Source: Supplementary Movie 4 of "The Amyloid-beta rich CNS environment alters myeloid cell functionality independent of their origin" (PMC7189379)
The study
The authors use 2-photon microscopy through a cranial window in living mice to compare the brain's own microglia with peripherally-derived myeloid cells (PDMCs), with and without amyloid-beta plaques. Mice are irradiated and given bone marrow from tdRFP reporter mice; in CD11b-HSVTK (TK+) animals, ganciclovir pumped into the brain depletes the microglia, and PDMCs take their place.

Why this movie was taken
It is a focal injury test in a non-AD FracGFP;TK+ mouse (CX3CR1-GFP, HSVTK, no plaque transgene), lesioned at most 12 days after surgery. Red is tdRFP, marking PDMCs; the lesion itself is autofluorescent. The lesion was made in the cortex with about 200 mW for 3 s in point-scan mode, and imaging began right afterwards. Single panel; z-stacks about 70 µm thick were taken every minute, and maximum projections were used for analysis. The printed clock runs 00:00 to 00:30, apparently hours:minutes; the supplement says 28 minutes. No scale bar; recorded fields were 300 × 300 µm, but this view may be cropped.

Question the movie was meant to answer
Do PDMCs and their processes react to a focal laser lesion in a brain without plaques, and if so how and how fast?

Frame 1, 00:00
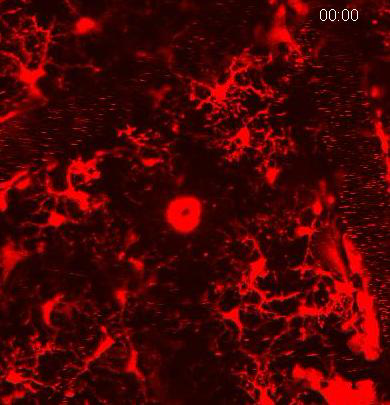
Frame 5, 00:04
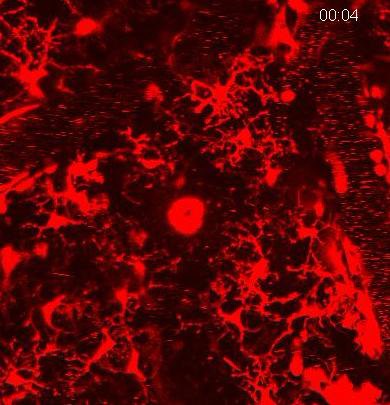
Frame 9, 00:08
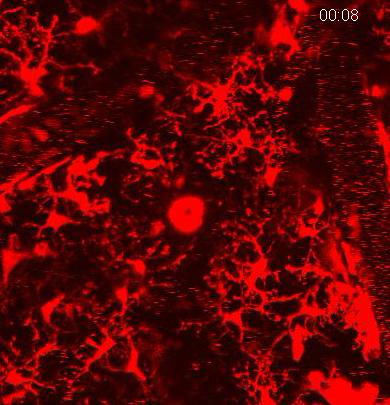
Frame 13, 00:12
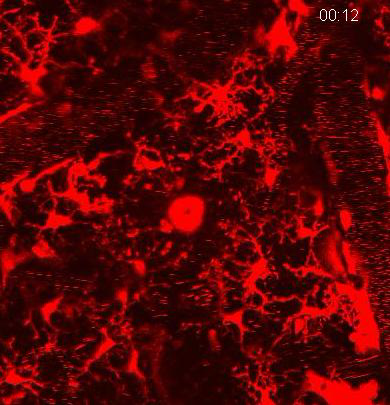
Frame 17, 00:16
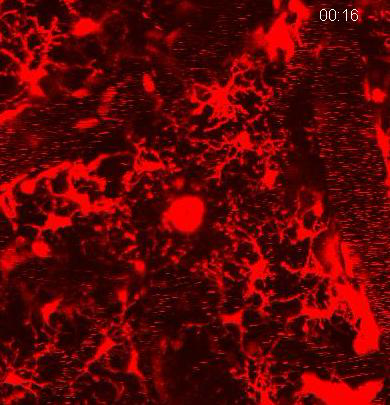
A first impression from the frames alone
The first structure to reach the wound has no visible stalk, pauses before advancing, then shifts around the rim and flattens. Frames: a swollen tdRFP structure is present from 00:00, moves little for about four to five minutes, advances and touches the rim near 00:12. Its lobe then lies about 50° further round by 00:19 and is nearly gone by 00:26. Established: microglial process tips at laser wounds usually settle and widen where they arrive. Inference: a small cell crawling over the damage, a mobile process tip, or replacement of one contact by another could explain it. A first responder that is a whole small cell rather than a process would separate part of the PDMC response from the usual microglial one.

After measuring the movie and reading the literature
A small roaming body reaches the wound first
In one movie of one laser wound, in a mouse whose brain immune cells had been replaced by blood-derived ones, the first thing to touch the wound was one small rounded body that moved in as a whole and probably slid around the edge; it may be a roaming cell, but that was not proved.

What is not proved comes first. This is one body at one lesion in one movie. No nuclear label, z-planes or unwounded control exist in the file, so 'whole cell' and 'attracted by the wound' cannot be tested. An unseeded tracker did not join the body across frames 6-7, and a process elsewhere in the field approached the lesion almost as far (16.2 against 16.8 px).

What is seen is still distinctive. A dim rounded body lies about 58 px from the lesion centre and hardly moves for three to four minutes. It brightens, stretches and moves in, reaching the rim at 00:11-00:12. Fixed-site measurements cover the tracker's gap: the old site, apart from a small static spot, falls from 7719 to 201 counts while the midway site peaks at frame 8 and the rim site fills from frame 9. A growing process would keep its base filled; here the rear leaves. From frame 8 its area and summed brightness are steady, though it had brightened about five-fold in frames 2-6. It is similar in size to bright bodies in the vessels.

At the rim it slides from about 221 to 200 degrees over five minutes, which survives a 2 px error in lesion centre. By 00:19 it lies near 167, but the large step falls on a field jump and frame 19 gives no usable angle. Lobe brightness is alike at frames 18 and 20 (17,134 and 17,154), which favours one object without proving it. Further sliding is within error. The lobe is nearly gone by 00:25-00:26.

A thick stalk is unlikely, but half the control branches were also too dim to detect, and at frame 8 a link to older structures was visible. A process tip on a thin stalk therefore remains the main rival, at about 0.22; a small donor leukocyte or young macrophage stands at about 0.62.

It did not repeat in the one other movie that shows donor cells, Movie 6, judged by eye. The paper reports process speed only, and Fig. 4b shows the start and end, when the lobe is not at the rim. The nearest paper opened shows round donor neutrophils roaming mouse cortex after photothrombosis. What would be new is only the setting and the speed: one arrival within about 12 minutes at a point lesion in a repopulated brain. Whether this body entered the paper's process-speed scores is unknown.

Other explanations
1. Mobile process tip on a thin stalk (about 0.22). For: bulbous tips are common here, a link at frame 8, a static spot at the vacated site, weak stalk test. Against: the old site apart from the spot empties to about 3% of its peak, and the tip must sweep around the rim.

2. Two rim contacts in succession (about 0.13 for the rim part; compatible with either a cell or a tip before it). For: the biggest angular step falls on the field jump, frame 19 is undefined, and a weak bump lies near 140 deg in frames 15-19. Against: 21 deg of sliding before the jump and similar lobe sums at frames 18 and 20.

3. Registration or lesion-shape artefact (about 0.03) for approach and early sliding. Against: local drift is small before frame 18 and the angles hold with a 2 px centre error.

4. A cell crawling in a capillary: untested, no plasma label; no vessel outline is seen there. This belongs within the leading reading as a whole cell but would change its meaning.

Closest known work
Nearest opened: PMC5854356 (passages). Donor-labelled neutrophils in marrow chimeras were imaged in mouse cortex after photothrombosis: nearly round, highly motile in tissue, nearly still on touching microglia. Same: small round donor leukocyte roaming injured cortex. What is left as new: one fast arrival, within about 12 min, at a point laser lesion in a brain repopulated by donor cells.

PMC6019563 (opened, passages): laser-ruptured arteriole in marrow chimeras; few blood-derived cells over days; microglial bodies migrate at 0.5-2 um/h. Differs: vessel bleed, slow sampling.

PMC7753044 (opened, passages): neutrophils crawl in mouse brain during LPS inflammation, no focal lesion.

PMC10090560 (opened, passages): gamma-delta T cells around laser microbleeds at 1-5 days.

PMC8298094 (not opened, abstract): pioneer neutrophil at tissue damage in zebrafish.

PMC13476746 (not opened, abstract): microglial migration to cortical laser lesions over 72 h.

The source cites ref. 44 for a similar difference in response to local injury; the paper I took it to be (PMC5987928, id from memory) could not be opened, so overlap is untested.

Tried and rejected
Nearest-neighbour blob track stuck to a static spot and was dropped for seeds placed by eye. Unseeded tracking with larger steps did not link frames 6-7 and did not separate this body from processes at the set threshold. The bulb-speed control of a check capped steps at 6 px, so its low speeds cannot be used as a fair comparison with this body's fastest steps. My earlier statements that sliding was shown on both sides of the field jump, and totalled about 70 deg, are withdrawn after the centre-error test. Lesion centroid by connected component was pulled by the lobe and replaced by a circle fit. Movie 6 lesion fits were unstable.

